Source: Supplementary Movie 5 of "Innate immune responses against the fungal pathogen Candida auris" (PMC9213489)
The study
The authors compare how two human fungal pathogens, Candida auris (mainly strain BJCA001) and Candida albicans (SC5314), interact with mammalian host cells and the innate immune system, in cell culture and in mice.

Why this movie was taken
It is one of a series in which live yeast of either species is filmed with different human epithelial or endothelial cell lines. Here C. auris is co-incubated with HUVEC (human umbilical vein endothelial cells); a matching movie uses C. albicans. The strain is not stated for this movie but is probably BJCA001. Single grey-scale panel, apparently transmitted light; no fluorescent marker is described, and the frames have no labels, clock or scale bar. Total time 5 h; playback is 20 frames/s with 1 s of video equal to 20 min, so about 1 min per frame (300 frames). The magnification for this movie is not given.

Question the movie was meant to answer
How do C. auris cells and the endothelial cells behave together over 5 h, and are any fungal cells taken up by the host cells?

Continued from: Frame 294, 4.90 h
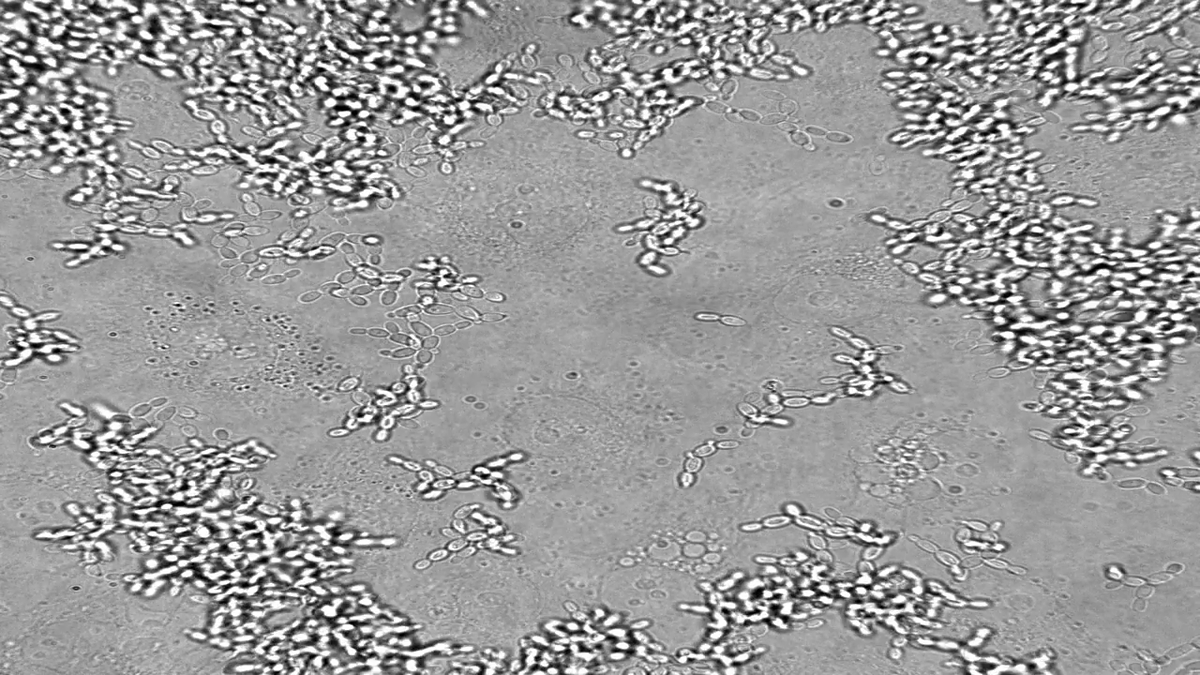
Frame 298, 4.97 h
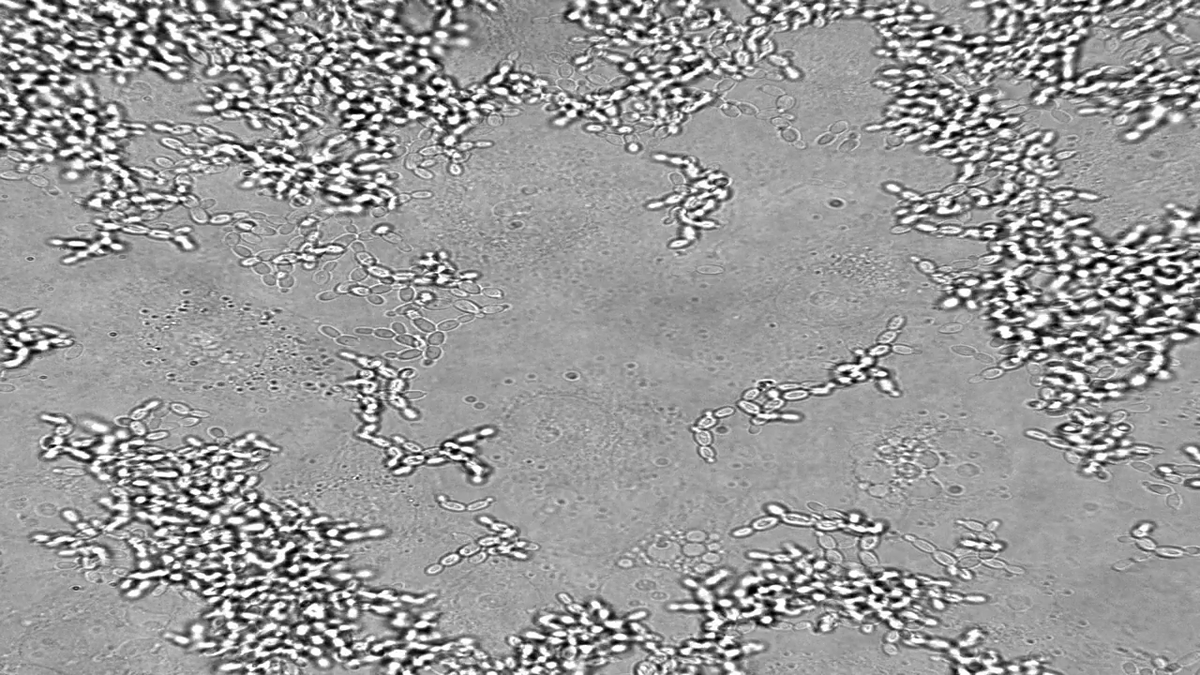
The *C. auris* groups keep trading partners to the end of the movie, and joining slightly leads among the small ones. Left of the central host nucleus, the compact group and its branched neighbour close their gap by about 4.93 h and form one continuous string by 4.97 h, while the group beneath sheds a short chain. Right of the nucleus, the free lower chain swings up against the branched group. The nearby pair fades from focus from 4.92 h, probably lifting into the medium.

The right-hand colony splits along its free edge: two arms draw apart by 4.97 h as contacts between raised branches give way. Thin, flat pairs near the upper chains also shift within minutes, so lying flat does not guarantee the anchorage I proposed earlier.

Host granules and vacuoles keep their places. Over nearly 5 h, *C. auris* has multiplied and aggregated without clear hyphae or demonstrable uptake, though transmitted light cannot exclude a few internalised yeast.

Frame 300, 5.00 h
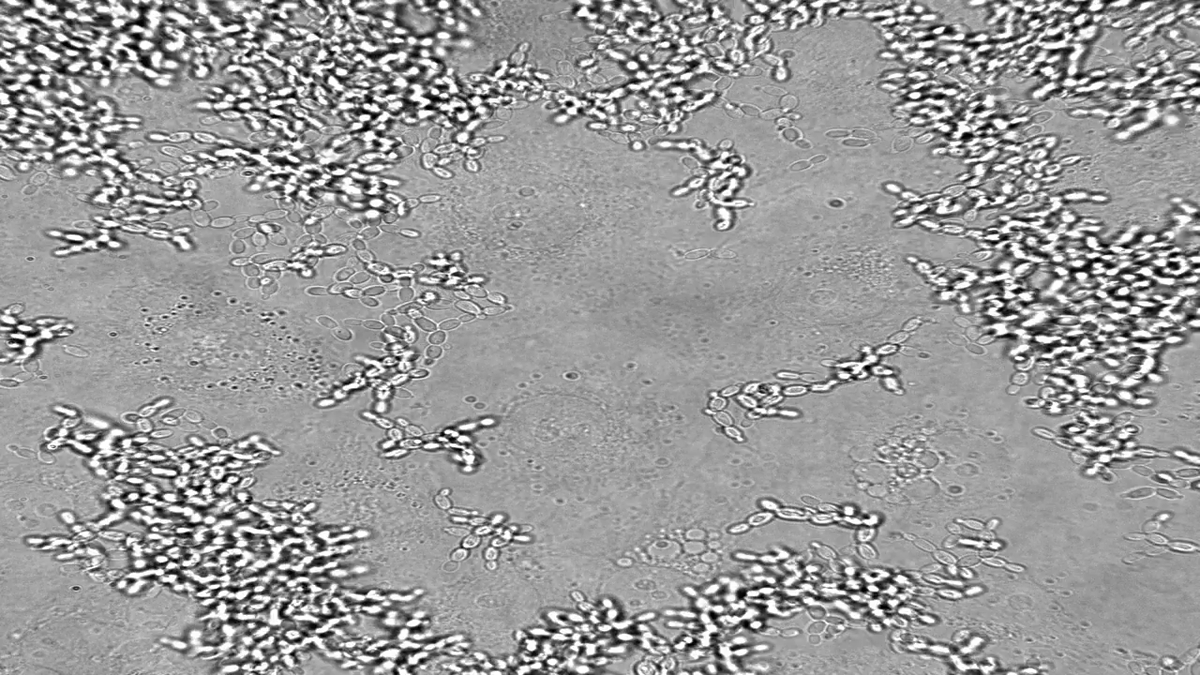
The *C. auris* aggregates end the movie still exchanging branches, so weak links remain reversible even after 5 h. The string left of the central host nucleus parts by 4.98 h when its upper half swings toward the host granules. By 5.00 h its lower half lies almost against a different part of that half, which fits rotation around loose contacts. The short chain shed from the group beneath returns by 4.98 h and becomes its upright arm, so that separation was brief.

Below the upper masses, a loose mat of thin, flat yeast outlines persists, as some have since before 4.6 h; settling branches or new buds could both have added to it. These in-focus cells lie close to the endothelial surface, and they are the ones for which transmitted light cannot tell lying on a cell from lying inside it.

The granules and vacuoles stay in place, and the endothelial layer shows no engulfing response. The final frames therefore support persistent extracellular aggregation of budding yeast, without clear hyphae or demonstrable uptake.

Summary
*C. auris* grows here as budding yeast whose daughters often stay attached, while chains drift over a thin endothelial sheet and link into clumps. At 0.00 h, pairs and short chains are scattered evenly and occupy about 6% of the view; by 5.00 h yeast occupy nearly half of it. By about 1.3 h, branching chains fold into three-dimensional clumps. From about 1.5 h, collisions enlarge clumps faster than budding can; by 3.18 h large masses have formed, while smaller clumps split and rejoin within minutes. From 3.3 to 5.00 h, branches repeatedly break and reattach, which fits weak adhesion or entanglement under drag. Clumps often move in different directions at once, so one steady current cannot explain their paths. Continued budding, joining and arrivals from outside the view build near-continuous masses at the margins, leaving the centre more sparsely covered.

The spread endothelial cells show no evident widespread rounding or lysis. They crawl slowly; the lower vacuolated cell moves about six yeast lengths, mostly before 2.5 h. The early rounded pair at the upper edge fades in place at about 1.67 and 3.2 h, probably by flattening. No clear hypha forms.

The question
The movie answers this partly. It clearly shows the joint behaviour: the yeast multiply and aggregate while the endothelial cells stay spread and do not visibly engulf them (compare 0.00, 3.18 and 5.00 h). The closest host approach comes from the smaller rounded cell, whose processes reach a yeast chain at 1.62–1.69 h without drawing any in. No uptake can be demonstrated. Several suspicious contacts proved extracellular: the clump against the lower vacuolated cell lifted away from 2.76 h, the stationary group near the host granules broke free by 4.18 h, and one of its released parts left by 4.25 h. However, transmitted light cannot separate yeast on top of thin cytoplasm from yeast inside it, and dense clumps hide the cells beneath, so rare internalisation remains possible.

The matching *C. albicans* movie looks very different: its yeast form long hyphae within the first hour, and its fungal network becomes nearly stationary, while *C. auris* groups keep moving to the end. So the restlessness seen here is probably a feature of these loosely held yeast, not only of the culture conditions.

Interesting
1. Reversible aggregation: clumps exchange branches within minutes, so weak links may let *C. auris* both aggregate and shed small groups. In other work an adhesin gives dispersible aggregates, whereas failed separation gives lasting clusters [PMC10957086]. I am confident of the exchange, but not whether adhesins, entanglement or late separation explains it. Adhesin mutants under controlled flow, with a cell-wall stain, would test this.

2. Uneven colonisation: an even scatter at 0.00 h becomes marginal masses around a sparser centre by 5.00 h, with roughly twice the yeast cover at the margins. This could reflect currents, imaging effects or local differences in endothelial adhesiveness. The pattern is clear in this one field; its cause is not. Tiled imaging of many fields, with and without endothelium and at lower light dose, would separate these.

3. Host vesicles: both vacuolated cells hold only one or a few large vacuoles at 0.00 h but several by about 2.3–3.2 h. In the left-hand cell, a row of granules draws into one cluster by about 0.95 h, and dark granules become roughly two to three times as many by about 2.5 h. Stress, lysosomal change or lipid storage is possible. Confidence that this is a response to yeast is low, because focus may contribute and vacuoles were present at the start. Lysosome and lipid dyes with yeast-free controls would test it.

